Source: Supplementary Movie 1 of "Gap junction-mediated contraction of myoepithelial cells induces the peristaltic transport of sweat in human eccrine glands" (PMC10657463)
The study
The authors isolate eccrine glands from fresh human postoperative skin, stain them alive, and film the coiled portion by 3D confocal microscopy to test whether and how it moves under drugs that mimic or block nerve signals.

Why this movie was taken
It is the control without the cholinergic drug pilocarpine; plain PBS is added at time 0. The gland sits on collagen gel in calcium/magnesium-free PBS. Left: overlay of Acti-stain 488 (phalloidin, filamentous actin; yellow) and Hoechst 33342 (nuclei; light blue). Middle: actin. Right: nuclei. In the middle and right panels the starting image is green and the later image magenta; overlap looks white or grey, and separate green and magenta mean a shift in position. The paper identifies actin-rich spindle-shaped cells of the secretory duct as myoepithelial, and round nuclei there as luminal secretory cells. Frames are 30 s apart; the partly cropped clock appears to run from -0:30 to 28:00 (min:s). No scale bar.

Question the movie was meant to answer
What, if anything, happens to the positions of the actin structures and nuclei over time when only PBS is added?

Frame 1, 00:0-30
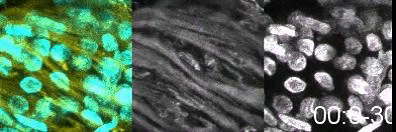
This is the secretory coil of a human sweat gland, where secretory cells surround a lumen and spindle-shaped myoepithelial cells lie outside them, against the basement membrane. In the living gland, sympathetic nerves release acetylcholine onto muscarinic receptors; calcium rises, secretory cells move salt and water into the lumen, and myoepithelial cells can contract through actin and myosin, probably supporting the tubule against luminal pressure and helping to expel sweat. Here the gland has lost its nerve supply and will receive only PBS, so the test is whether the tissue moves without a cholinergic signal. The calcium-free bath should also limit calcium entry, though stores inside the cells may remain.

Thirty seconds before the addition, the myoepithelial layer appears intact: phalloidin marks long, nearly parallel actin bundles sweeping obliquely across the field, an arrangement suited to pulling along the cells' length. Round to oval Hoechst-stained nuclei, probably mostly luminal, crowd among and beneath them, while a few elongated nuclei probably belong to myoepithelial cells. Small, bright actin outlines between the bundles may be the borders or canaliculi of secretory cells. The actin and nuclear comparisons show no separated signals, as expected at the starting reference; one frame cannot reveal whether the bundles carry resting tension.

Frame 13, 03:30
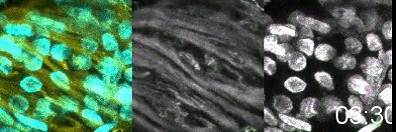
The gland stays essentially at rest through the first three and a half minutes after PBS, so neither adding fluid nor the mechanical disturbance that comes with it sets off a visible contraction. If the myoepithelial cells had shortened, their actin bundles would have slid or bunched and dragged neighbouring nuclei along. Instead the bundles keep their course and spacing, and the starting and later signals still overlap almost completely. The luminal nuclei likewise keep their positions relative to one another.

What movement there is belongs to the whole field: between about 01:00 and 02:00 nuclei and bundles shift together by about a thirtieth of a nuclear width, then hold at that distance. Because no part moves ahead of another and nothing closes up along the bundles, slight movement of coil, gel or stage is likelier than contraction. Stillness fits absent muscarinic drive. Low external calcium and phalloidin's stabilising of filaments could also dampen movement, though an actin-stained gland does move in the paper's pilocarpine movie; tension without shortening would not show.

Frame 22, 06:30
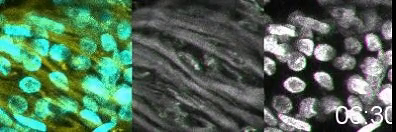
The gland still shows no contraction six and a half minutes into PBS. The myoepithelial actin bundles keep their length, spacing and oblique course, and their starting and later signals still overlap almost entirely. The only change is a slow creep that turns round: after about 03:30 the tissue leaves the side it had first drifted to, passes its starting position and ends on the other side by 06:30, about a fifteenth of a nuclear width from the start. The rims of several nuclei begin to show this from about 05:30.

The nuclei shift the same way, without changing shape or closing the gaps between them. Shortening myoepithelial cells should instead bring nuclei closer along the bundle axis or make the actin buckle, so this is probably passive drift; because it changed direction, one-way settling on the collagen does not explain it alone. Faint mismatches around the small actin outlines could reflect a slight focus change. Without calcium imaging, the lack of shortening fits missing cholinergic drive but cannot show whether calcium signalling is silent.

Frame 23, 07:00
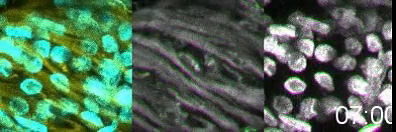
The gland jumps nearly as a block in this half minute, and its myoepithelial cells do not visibly shorten. The nuclei move together in nearly the same direction by about an eighth of a nuclear width, and the small actin-rich spot beside them goes along. The jump undoes the sideways creep that had built up to 06:30 and carries the tissue to a new position about a tenth of a nuclear width from its start. It runs largely along the actin bundles, yet the distances between nuclei along that axis do not change, so nothing is drawn together. The starting and later signals now separate at many bundle edges and nuclear rims, including at the lower margin.

This is far more abrupt than the creep before it, so steady settling cannot explain it. The coil probably slipped slightly on its collagen, or the gel or stage shifted. A pull from a part of the coil outside the field would look similar, so local cells need not have contracted. A lasting offset would fit displacement; progressive bundle shortening would point to contraction.

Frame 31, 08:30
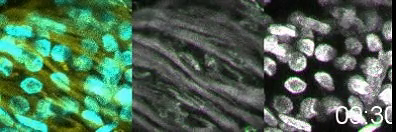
The gland eases back part of the way toward its starting position over these two and a half minutes, and the myoepithelial cells still show no shortening. The offset of about a tenth of a nuclear width at 07:00 shrinks fastest in the first minute and is roughly halved by 09:30, so the signals along bundle edges and nuclear rims overlap better without matching fully. The bundles keep their oblique course and spacing, and the nuclei between them keep their shapes and mutual distances.

This quick, slowing and incomplete return resembles a soft support relaxing after a disturbance: the gel or stage was probably knocked, or the coil slipped a little and partly recovered. The tissue does not go back to where it lay at 06:30, so a fully reversible twitch fits poorly, although a passing pull from elsewhere in the coil remains possible. Nothing in the field contracted and relaxed. Thin mismatches persist at some nuclear rims and around the small actin outlines low in the field. Without a cholinergic signal, the tissue still behaves as a resting, passively held sheet.

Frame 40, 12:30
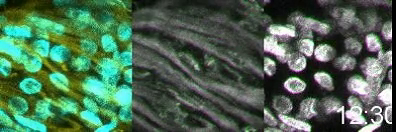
The gland stays at rest for these three minutes, with no contraction of the myoepithelial cells twelve and a half minutes into PBS. Their actin bundles keep their course and spacing and neither buckle nor bunch. The nuclei between them hold their shapes and mutual distances, and the tissue comes closest to its starting position at about 10:30.

From then on it creeps away again, until at 12:30 the nuclei sit together about a fifteenth of a nuclear width from where they began and thin separations reappear at their rims and along some bundle edges. Unlike the jump at 07:00, this shift is gradual, and it runs mainly across the bundles. Because neighbours move together without closing up along the bundles, passive drift of the gland, gel or stage probably explains it better than a local pull, though a tug from elsewhere in the coil remains possible. Resting secretory coil without a cholinergic signal thus shows no clear build-up of shortening, although weak contractility masked by phalloidin or low calcium cannot be excluded.

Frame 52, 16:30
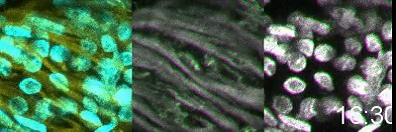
The gland stays uncontracted sixteen and a half minutes into PBS, but it does not return to its starting position. The creep seen at 12:30 continues until about 14:00, when the nuclei sit about a tenth of a nuclear width from where they began. It then stops and eases back a little, leaving them still displaced by less than that at 16:30.

The nuclei shift together, mostly across the myoepithelial actin bundles, and keep their shapes and spacing. Shortening of these cells should mainly draw tissue along the bundles, yet the bundles neither bunch nor buckle. Passive movement, such as the coil relaxing on its collagen or the stage creeping back and forth, is therefore the more likely cause, though a weak pull from coil outside the field cannot be excluded. A lasting offset alone is not evidence of contraction; without a cholinergic signal, this stretch still shows no coordinated shortening.

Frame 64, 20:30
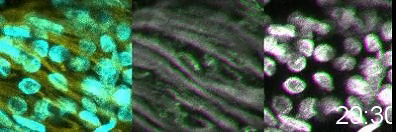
The gland still shows no contraction, but its offset from the starting position grows again. After a brief lull around 17:00 the tissue creeps steadily, so that by 20:30 the nuclei lie about an eighth of a nuclear width from where they began and the starting and later signals separate along many actin bundle edges. The nuclei move nearly together, keeping their shapes and neighbours, and the bundles neither buckle nor bunch.

This new movement runs obliquely and rather more along the myoepithelial bundles than the earlier shift, which was mostly across them. A weak pull therefore cannot be ruled out by direction alone. The retained spacing argues better against local shortening: distances along the bundles have changed by less than one per cent since the start, making passive movement of coil, gel or stage the likelier cause. Some positional drift evidently occurs without pilocarpine, setting the background above which a drug response would have to stand out.

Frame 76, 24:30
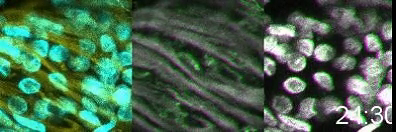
The gland remains at rest while its displacement rocks back and forth rather than building steadily. From about 21:00 to 23:00 the tissue slides part of the way back toward its start, then turns and by 24:30 has nearly regained its 20:30 position. Similar returns came near 02:30, 09:00 and 16:00, roughly every seven minutes. The myoepithelial bundles keep their course without bunching or buckling, and the nuclei, including spindle-shaped ones, hold their shapes and gaps. Contraction and relaxation should draw neighbours together and release them; here the whole field swings as a block, so a slow cycle in stage, gel or temperature probably explains it better.

The phalloidin signal has also been fading gradually since the start, by about 15 per cent in the large bundles but about 30 per cent in the small outlines low in the field, which now show mainly their starting signal. Bleaching probably explains the general loss, and a slight change in focal depth the greater loss in these thin structures; local loss of actin remains possible. Without pilocarpine, the tissue still shows no coordinated shortening.

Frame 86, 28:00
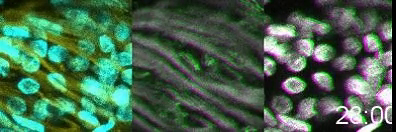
The gland ends the recording without a visible contraction, but its slow displacement carries on. From 24:30 to about 27:30 the tissue creeps farther in the same oblique direction, then levels off. The nuclei end nearly a fifth of a nuclear width from where they began, and the offset runs along most nuclear rims and many myoepithelial actin bundle edges. Round and spindle-shaped nuclei move the same way and keep their shapes, and the bundles neither buckle nor bunch.

Spacing is almost, not perfectly, preserved: over the whole film distances shrink gradually by just under one per cent along the bundles and about half that across them. Slight compaction, tilt or focus change could do this, and very weak tightening cannot be excluded. The paper's pilocarpine movie looks different: parts of the field there move by different amounts and its area shrinks about five per cent within a few minutes, then recovers. PBS alone is thus followed by shared drift and no coordinated shortening here. That fits a resting gland without cholinergic drive, though this control does not itself show that this gland could still contract.

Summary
In the secretory coil, spindle-shaped myoepithelial cells wrap the luminal cells that produce sweat. Acetylcholine from sympathetic nerves normally drives secretion and can make the myoepithelial cells contract through actin and myosin. This isolated gland received only PBS, so it had no added cholinergic signal.

At -0:30 the myoepithelial actin forms long, nearly parallel bundles with luminal nuclei crowded among them. PBS triggers no visible contraction, and the tissue only creeps slightly, first one way and then the other, through 06:30. At 07:00 the whole field jumps by about an eighth of a nuclear width; the resulting offset is about halved by 09:30. From 10:30 the tissue drifts away again, partly returning near 16:00 and 23:00, and by 27:30 to 28:00 lies nearly a fifth of a nuclear width from its start. Throughout, the bundles neither bunch nor buckle, and spacing changes by about one per cent at most on average. Passive drift of coil, gel or stage is the likeliest cause, though a weak pull from outside the field cannot be excluded.

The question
After PBS alone, actin structures and nuclei keep nearly the same positions, with small shared drift, one abrupt shared jump and no coordinated contraction. The movie answers this clearly for visible movement in this field. At 06:30 and 12:30 the offset is only about a fifteenth of a nuclear width; at 20:30 and 28:00 separations run along bundle edges and nuclear rims, while neighbours move together. In the paper's pilocarpine movie, by contrast, different parts of the field move by different amounts and its area shrinks about five per cent within a few minutes, then recovers.

It answers the cause of the drift, and the absence of any contractile activity, only partly. Distances shrink by just under one per cent along the bundles and half that across them over 28 minutes, which compaction, tilt, focus change or very weak tightening could produce. The pilocarpine movie shows that an actin-stained gland can move, but this control cannot show that this particular gland remained able to contract, or exclude tension without shortening.

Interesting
First, the phalloidin signal fades unevenly: by 24:30 to 28:00 the large bundles lose about 15 per cent, the small outlines low in the field about 30. Bleaching plus a slight focus change is likeliest. If the outlines are secretory-cell borders or canaliculi, low calcium might instead be weakening their junctional actin; confidence is low, and their identity is uncertain because in stained sections of the secretory portion phalloidin followed the myoepithelial marker, not the luminal one [PMC5479532]. Full-depth stacks with a junction marker, with and without calcium, would test this.

Second, the whole field rocks back and forth about every seven minutes on top of the drift, while spacing does not follow the same rhythm. I am fairly sure of the pattern but not its cause. Slow cycling of temperature or stage is likelier than rhythmic contraction, and the jump at 07:00 looks like a separate mechanical disturbance. Beads in the gel and a myosin inhibitor would separate drift from cell force.

Third, rounded nuclei appear in the gaps between myoepithelial bundles. Secretory cells may reach between these cells toward the basement membrane, allowing contraction to act on them directly. Confidence is moderate, because optical depth could mix layers. Membrane and basement-membrane labels in 3D would test it.

